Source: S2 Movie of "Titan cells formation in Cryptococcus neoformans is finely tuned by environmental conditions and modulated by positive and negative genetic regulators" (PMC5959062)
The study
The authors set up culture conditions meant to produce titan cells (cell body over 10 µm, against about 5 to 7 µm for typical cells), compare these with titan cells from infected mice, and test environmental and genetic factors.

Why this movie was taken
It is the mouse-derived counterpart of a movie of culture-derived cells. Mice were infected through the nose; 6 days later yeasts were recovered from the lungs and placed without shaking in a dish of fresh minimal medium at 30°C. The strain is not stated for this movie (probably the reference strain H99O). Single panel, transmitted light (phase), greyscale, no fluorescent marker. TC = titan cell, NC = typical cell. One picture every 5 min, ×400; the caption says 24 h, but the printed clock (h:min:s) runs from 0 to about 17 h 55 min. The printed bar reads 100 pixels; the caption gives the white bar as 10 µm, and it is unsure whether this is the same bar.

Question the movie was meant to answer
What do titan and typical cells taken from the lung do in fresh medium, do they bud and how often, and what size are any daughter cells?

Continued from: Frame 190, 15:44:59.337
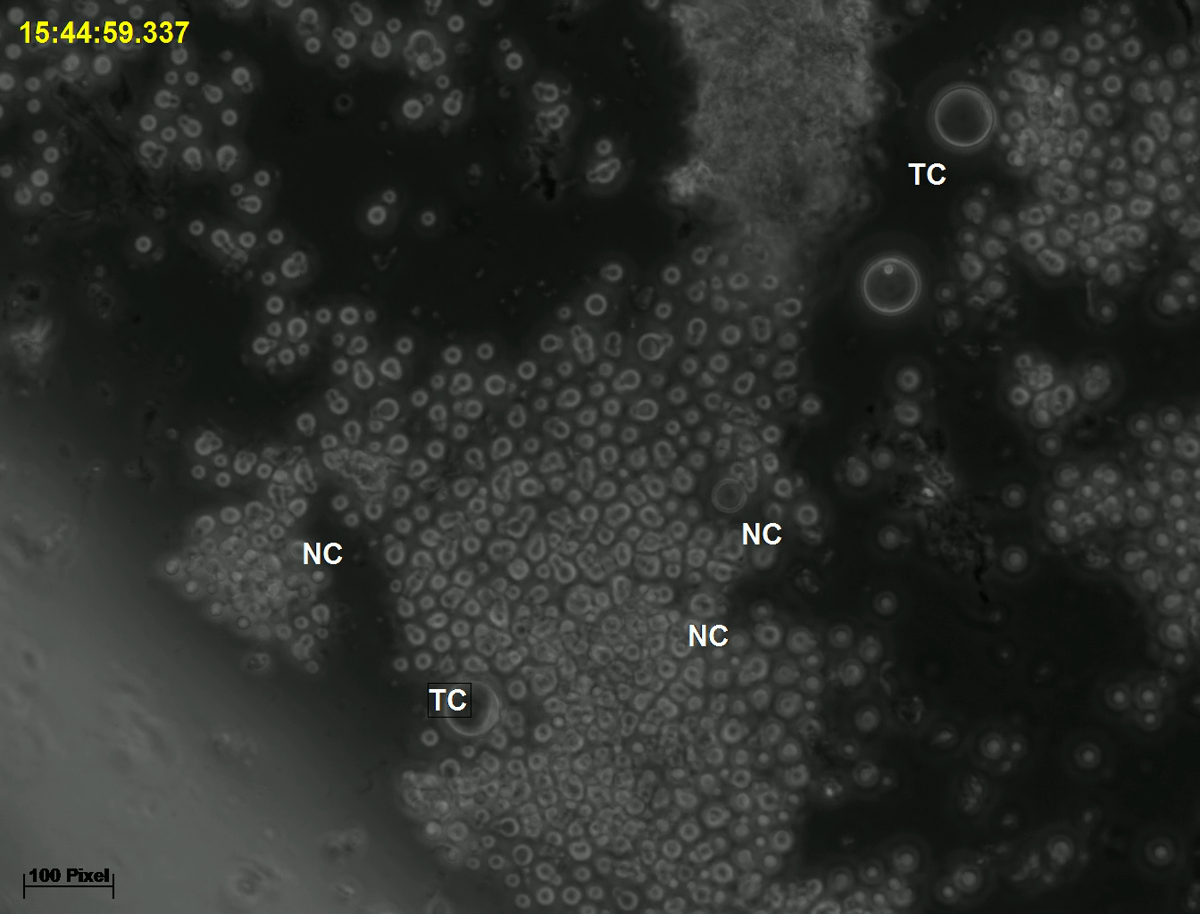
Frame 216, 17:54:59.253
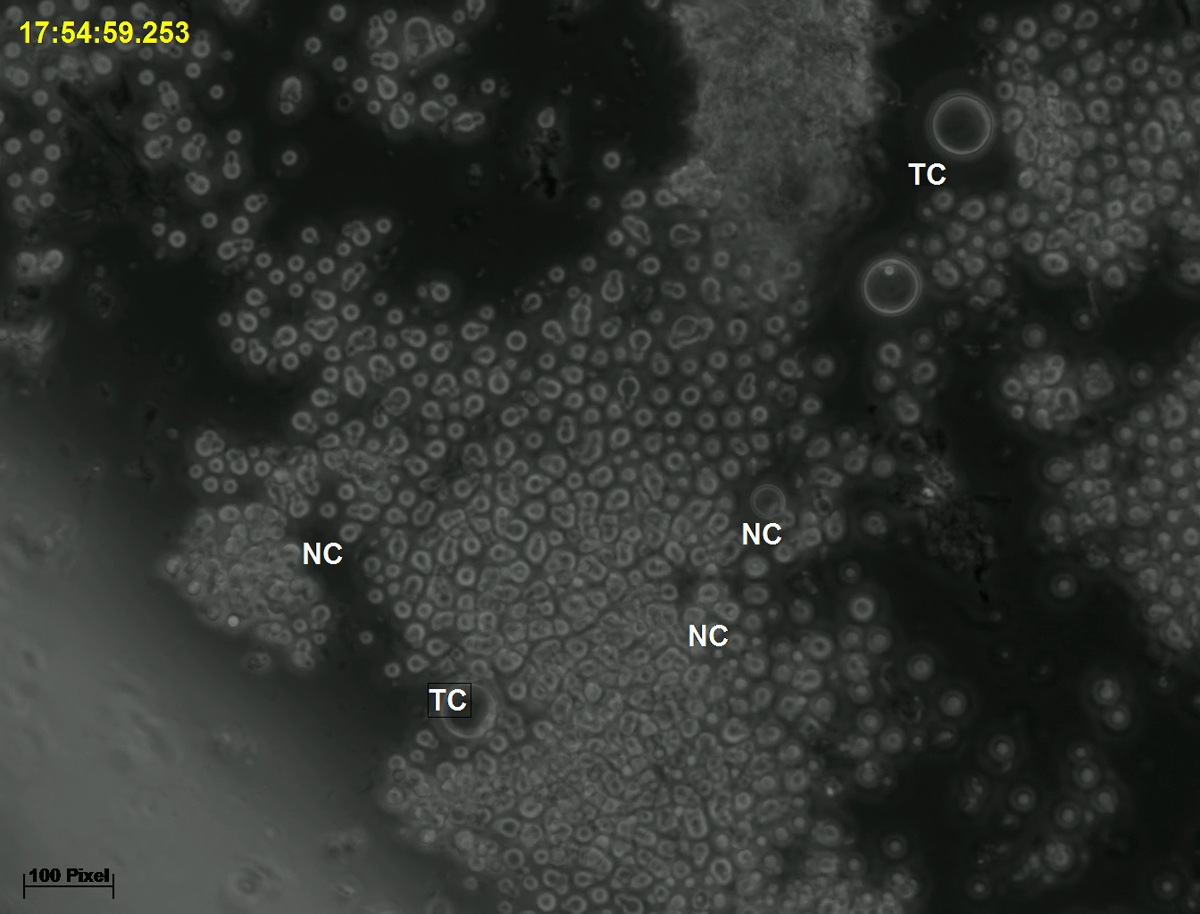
The yeasts are still dividing at almost 18 h, with no general arrest. The upper titan cell frees a daughter at 16 h 45 and another at 17 h 55, the last frame, so it ends the movie on the same cycle of roughly 65 to 70 min and at the same site. The lower one appears to free a daughter near 16 h 35, but neighbours make its final cycles uncertain.

Budded cells remain common along the colony's upper margin, where progeny stay spaced apart. One larger cell there, round at 15 h 45, starts a bud at about 16 h 20 that still seems attached at the end, longer than buds stayed on typical cells early on; this could mean a slower cycle or only delayed separation. Drifting budded cells join this edge by about 16 h 30, so arrivals still add to local growth. The centre and left typical-cell clump become more crowded, probably by stacking, and slower division there remains possible. The upper titan cell's progeny now reach the unlabelled large cell, which has shown no bud throughout.

Overall, both lung-derived forms divide, and the upper titan cell freed 16 daughters in 18 h without slowing or measurably enlarging. Traceable titan daughters were small, and no progeny visibly reached titan size, consistent with titan formation needing cues absent from this medium.

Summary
Titan and typical *Cryptococcus* cells from the lung both bud in fresh medium. The upper labelled titan cell frees 16 small daughters in 18 h, one every 65 to 75 min (mean about 68 min), with no slowing; the lower one keeps a similar pace (65 to 80 min, mean about 70 min) until neighbours blur its cycle after about 15 h. Daughters leave repeatedly from one side and neither mother measurably enlarges, so growth is directed into buds, probably by secretion focused at a persistent site. Typical cells and the new daughters bud too, so progeny soon account for most of the increase. By 9 h the lower titan cell's offspring and the typical cells' offspring form one broad colony, which until then roughly doubles every two hours or a little more, slower than the mothers' cycle, probably because new daughters take longer before their first division. After 11 h the colony centre overlaps, probably by stacking, and drifting yeasts, some carrying buds, join its margins, so local counts no longer measure division alone. Budded cells remain common at 17 h 55, arguing against general arrest, although slowing in crowded centres is possible. One unlabelled large cell never visibly buds. Removal of host signals and supply of nutrients are plausible causes, but neither was tested here.

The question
The movie largely answers it. Both forms bud, at nearly the same rate: titan cells release a daughter about every 65 to 80 min, and two typical cells from the lung, timed over the first 7 to 8 h, about every 55 to 75 min (means near 65 min). Only a few mothers could be timed, so small differences are not meaningful. Traceable titan daughters left at about a third of their mother's diameter, somewhat smaller than the typical cells from the lung, and the 9 h, 13 h 30 and 17 h 55 frames show no titan-sized progeny. Absolute sizes are unresolved: if the printed bar were 10 µm, titan cells would measure only about 6 to 7 µm, so it probably is not.

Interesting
1. The unlabelled large cell stays round and budless for 18 h, with a small bright body inside, while equally large neighbours divide. It could be dormant, arrested or dead; the absence of visible buds is fairly certain, the cause is not. Viability dye, DNA staining and regrowth of isolated cells would separate these.

2. Titan buds repeatedly emerge on one side: all 16 of the upper cell's buds and the timed buds of the lower one. In other work *C. neoformans* preferentially reuses one bud site (PMC7957021), so titan cells probably keep this habit despite their size; confidence is good for the side, moderate for the exact site, since only two cells were followed. Bud-scar staining and tagged septins or Cdc42, in wild type and bud-site mutants, would test it.

3. The left typical-cell group stays a tight clump, whereas most main-colony cells remain evenly spaced until crowded. Capsule thickness, incomplete separation or adhesion to lung material could differ. The pattern is clear, its cause uncertain. India ink or capsule antibody, acapsular mutants and washed, lung-material-free cells would distinguish these.

